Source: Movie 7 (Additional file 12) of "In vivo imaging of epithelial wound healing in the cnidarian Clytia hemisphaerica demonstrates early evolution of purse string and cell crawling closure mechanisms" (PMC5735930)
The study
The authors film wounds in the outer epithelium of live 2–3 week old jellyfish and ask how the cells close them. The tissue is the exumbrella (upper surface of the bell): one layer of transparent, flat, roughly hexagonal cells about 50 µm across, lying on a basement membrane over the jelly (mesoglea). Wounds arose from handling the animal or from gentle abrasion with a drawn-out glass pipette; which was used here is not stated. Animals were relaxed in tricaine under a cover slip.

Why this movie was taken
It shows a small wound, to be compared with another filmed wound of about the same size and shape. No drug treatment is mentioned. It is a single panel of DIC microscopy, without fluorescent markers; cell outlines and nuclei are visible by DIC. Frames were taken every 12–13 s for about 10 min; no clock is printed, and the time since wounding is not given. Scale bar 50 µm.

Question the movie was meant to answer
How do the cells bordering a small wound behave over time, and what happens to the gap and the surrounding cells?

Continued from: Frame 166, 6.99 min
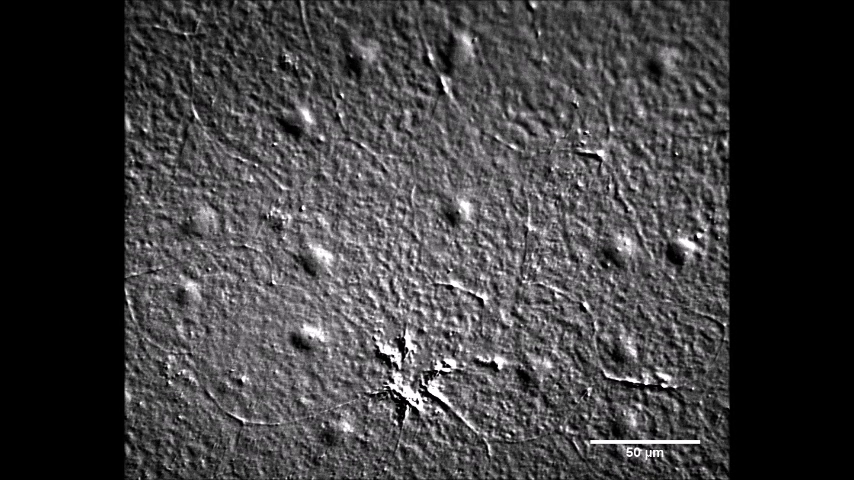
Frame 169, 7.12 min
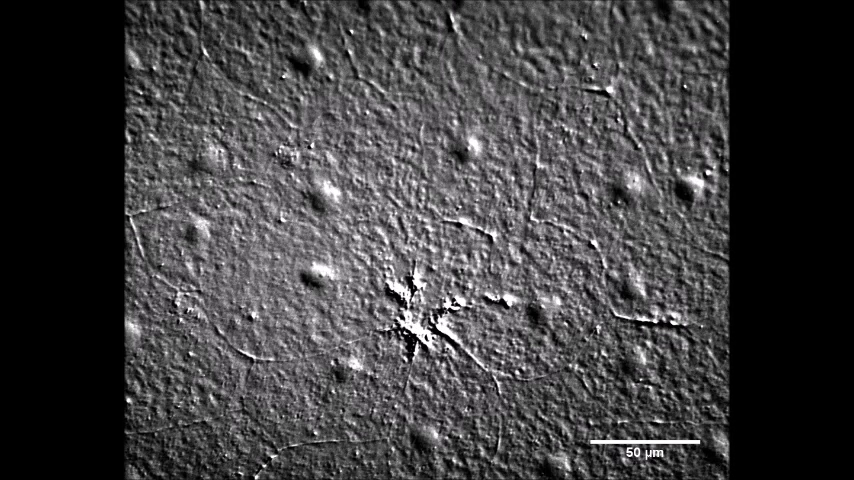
The marginal cells show no more than a few tenths of a micrometre of further closure in this single image step, too little to judge the pace. Nuclei, junctions and wound margins all jump together by roughly 29 µm, far more than the earlier drift and without changing their spacing, so this was either the observer recentring the view or the whole animal slipping. It is not cell migration.

The upper lumps, lower lumps and right-hand arms keep their star arrangement to within about a micrometre. The groove beside the lower-right arm and the narrow smooth strips persist, so the thick margins are still held apart there.

The jump brings more of the tissue below the wound into view. Cells there have broad, intact outlines, and the lower-right arm can be followed to an ordinary three-way junction between neighbours. This supports the arms being gathered ends of cell–cell borders rather than debris. These cells are not obviously drawn out toward the wound.

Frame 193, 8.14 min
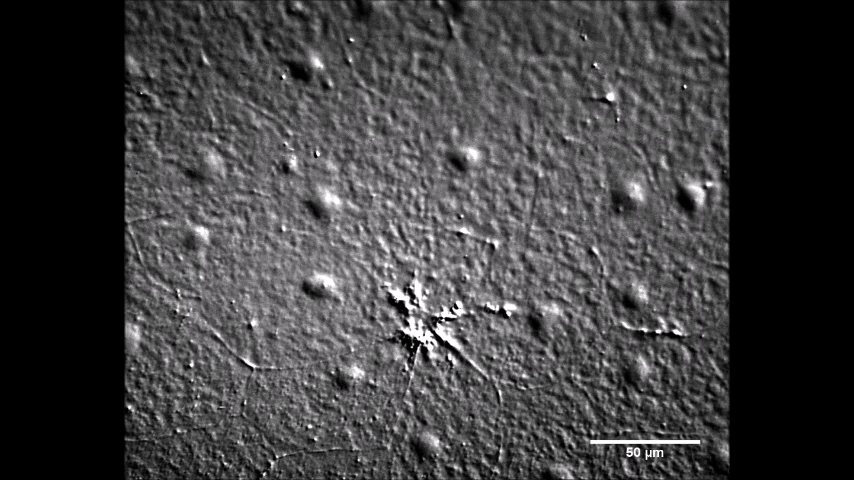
The marginal cells go on gathering inward at about 2 µm per minute. Once the roughly 4 µm carriage of the whole sheet is allowed for, the upper and lower lumps come from about 25 to 23 µm apart, the upper-left and right-hand lumps from 28 to 26 µm, and the left margin and right-hand lump by about 2.5 µm. Flanking nuclei also come about 1 µm closer, so some of the pull reaches the cell bodies. The movement is smooth and small in each step, which makes it easy to miss.

From about 7.6 minutes, short spiky ridges appear around the lower lumps and the inner end of the lower-right arm, and they persist to the end, while the groove between these two narrows until they nearly touch. The cell edges are probably puckering as they are packed together, with surplus membrane and cortex thrown into radial folds. The ridges arrive with a focus shift, though, so some were perhaps only revealed.

Continued shortening with new folds fits active contraction at the closing point. DIC still cannot show whether a thin, continuous cell layer seals the centre.

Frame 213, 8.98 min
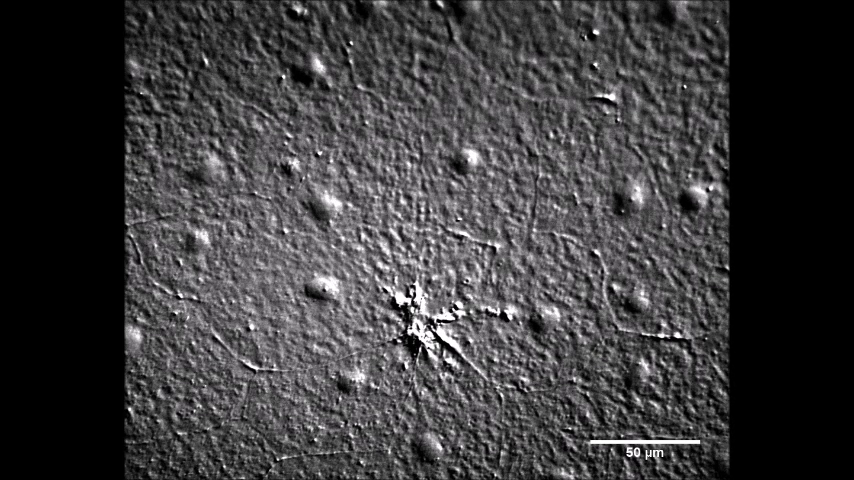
The marginal cells continue to close at the centre, and the upper and lower lumps come a further 2 µm or so together, measured against each other rather than against the roughly 1 µm drift of the sheet. From about 8.4 minutes, the smooth notch between them fills. By the end they form one nearly continuous knot, a union that persists through several focus changes. The upper-left and right-hand lumps close by only about 1 µm, so the pull is uneven. Cell margins already in contact are probably shortening and bunching, by cortical actomyosin or by retracting lamellipodia; DIC cannot distinguish these.

Junctions now run from the knot toward ordinary cell borders below, left and lower-right, including a three-way junction, supporting its being a convergence of neighbouring cells' edges. Sharper focus may have exposed them. Nearby nuclei come closer by about half a micrometre at most, so the cell bodies barely follow in this interval. Whether the centre is fully sealed remains unproven.

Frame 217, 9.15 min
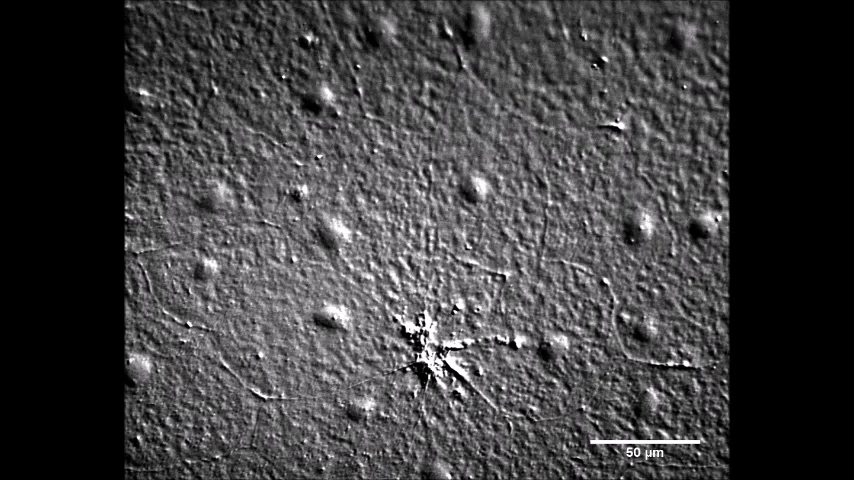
The marginal cells show no measurable further closure in these 10 seconds. Nuclei, junctions and wound edges all jump together by about 13 µm, through recentring of the view or slippage of the animal. The upper and lower lumps and the inner ends of the right-hand arms keep their spacing to within about a micrometre. The knot also stays joined through the jump and a slight focus change, which supports a physical connection between these cell margins, whether or not the centre is fully sealed.

The jump corrects one detail: a rounded lump I had counted as part of the right-hand arm stays behind while the tissue moves, so it was a loose particle. Without it, that arm reads as a more continuous beaded cell border, and movements judged near it deserve less weight.

The left junction can now be followed into the knot, probably through better focus. Surrounding cells keep their shapes, showing neither a new inward pull nor recoil.

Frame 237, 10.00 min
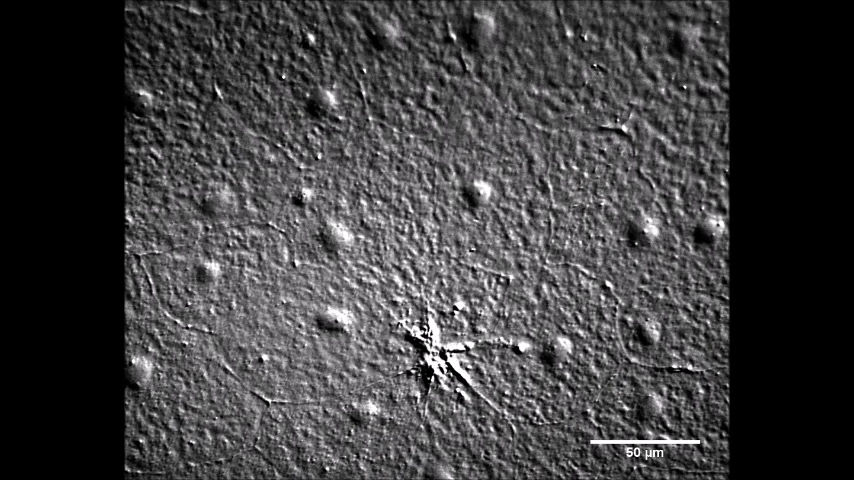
The marginal cells keep drawing their corners into the knot, and by the end of the movie the wound has become a slender star of convergent cell borders. The sheet is carried about 2 µm. Beyond that, the upper-left arm and the inner right-hand arm come about 2 µm closer and the upper and lower parts of the knot about 1 µm, so the inner ends of the two right-hand arms now almost merge with it. The two upper arms stand out more clearly from about 9.6 minutes, one continuing into a faint line away from the wound. Bunched cell margin is probably being drawn out along junctions under tension, although sharper focus also slims the outlines.

The nuclei on either side hardly move in this last interval, but they now lie about 10 µm closer together than at the start, so the cell bodies were pulled forward modestly while the thin edges spread, met and then gathered. The gathering has been steady overall, uneven only from side to side. It could come from a contracting cable, shortening lamellipodia or both; DIC cannot tell them apart. No open patch is resolvable now, though a complete seal remains unproven, and the puckered margins have not yet smoothed into ordinary flat epithelium.

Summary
The exumbrella is a single flat epithelial layer, so cells bordering a wound must cover the exposed matrix themselves. At 0 min they bordered a bare patch about 27 by 32 µm, with thin, organelle-poor aprons, probably lamellipodia, already spread into it. From the first frames these fronts crawled steadily inward, at about 2–3 µm per minute each, over specks that stay fixed on the wound floor. The bare area fell from about 640 µm² to 475 (1.27 min), 260 (2.29 min), 125 (3.31 min) and 45 µm² (3.81 min), when the left and upper-right fronts touched. By about 4.6–4.8 min opposing edges met along most of the gap. The thicker margins, which had followed the fronts, kept drawing together at about 2–3 µm per minute. They packed into a star, then a knot by 9 min, and a slender star of cell borders at 10 min.

Nuclei on either side came about 10 µm closer (111 to 101 µm), roughly three quarters of it before 4.6 min, while more distant nuclei kept their spacing to within about 1–2 µm.

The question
The bordering cells crawl over the matrix with lamellipodia (0.00–3.81 min), join neighbours along their sides as they go, meet across the gap (3.81–4.83 min), then gather their joined margins into a folded star (5.59, 8.14, 10.00 min). The gap's edge stays angular while it shrinks, unlike the smooth, rounded edge of the purse-string wound filmed for comparison. Surrounding cells keep their junctions and are pulled slightly inward, without whole cells migrating in.

The movie answers this largely. Crawling, contact and gathering can all be measured. DIC cannot show whether a cable or shortening lamellipodia drives the gathering, or prove the centre is sealed. Other work on small Clytia wounds found that lamellipodia cover the exposed basement membrane first, and that an actomyosin cable then contracts (PMC13329811). The sequence here fits that.

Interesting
1. The flanking cells move in mostly while the lamellipodia crawl, and less during the later gathering. Fronts gripping the matrix may pull their cell bodies forward, with the later contraction confined mainly to the margins. I am fairly sure of the timing, less so of the cause. Tracking fluorescent nuclei and membranes with myosin inhibited, so that only crawling remains, would test it.

2. Thickened margin gathers where junctions reach the wound, leaving radial arms. Contraction acting on joined cell corners could pack surplus membrane and cortex there. In the study's blebbistatin movie aprons spread and meet but no such star forms, which favours myosin; the mechanism here is still a guess. Live actin and myosin reporters would locate the force, and longer filming would show whether the folds relax.

3. The margins draw together at much the same pace before and after the fronts meet, so no sudden contraction marks contact. Crawling may hand over gradually to contraction as different stretches of matrix are covered. I am moderately sure of the pace, since lumps change shape as they are tracked. Cutting the joined margin by laser just before and after contact, and comparing recoil, would show when tension rises.

4. The upper-right marginal cell looks unusually small and shows no clear nucleus, yet spreads a large lamellipodium. It could be a cell fragment, or overlap of larger neighbours could outline it. I am unsure. DNA and membrane stains with confocal sections would decide.

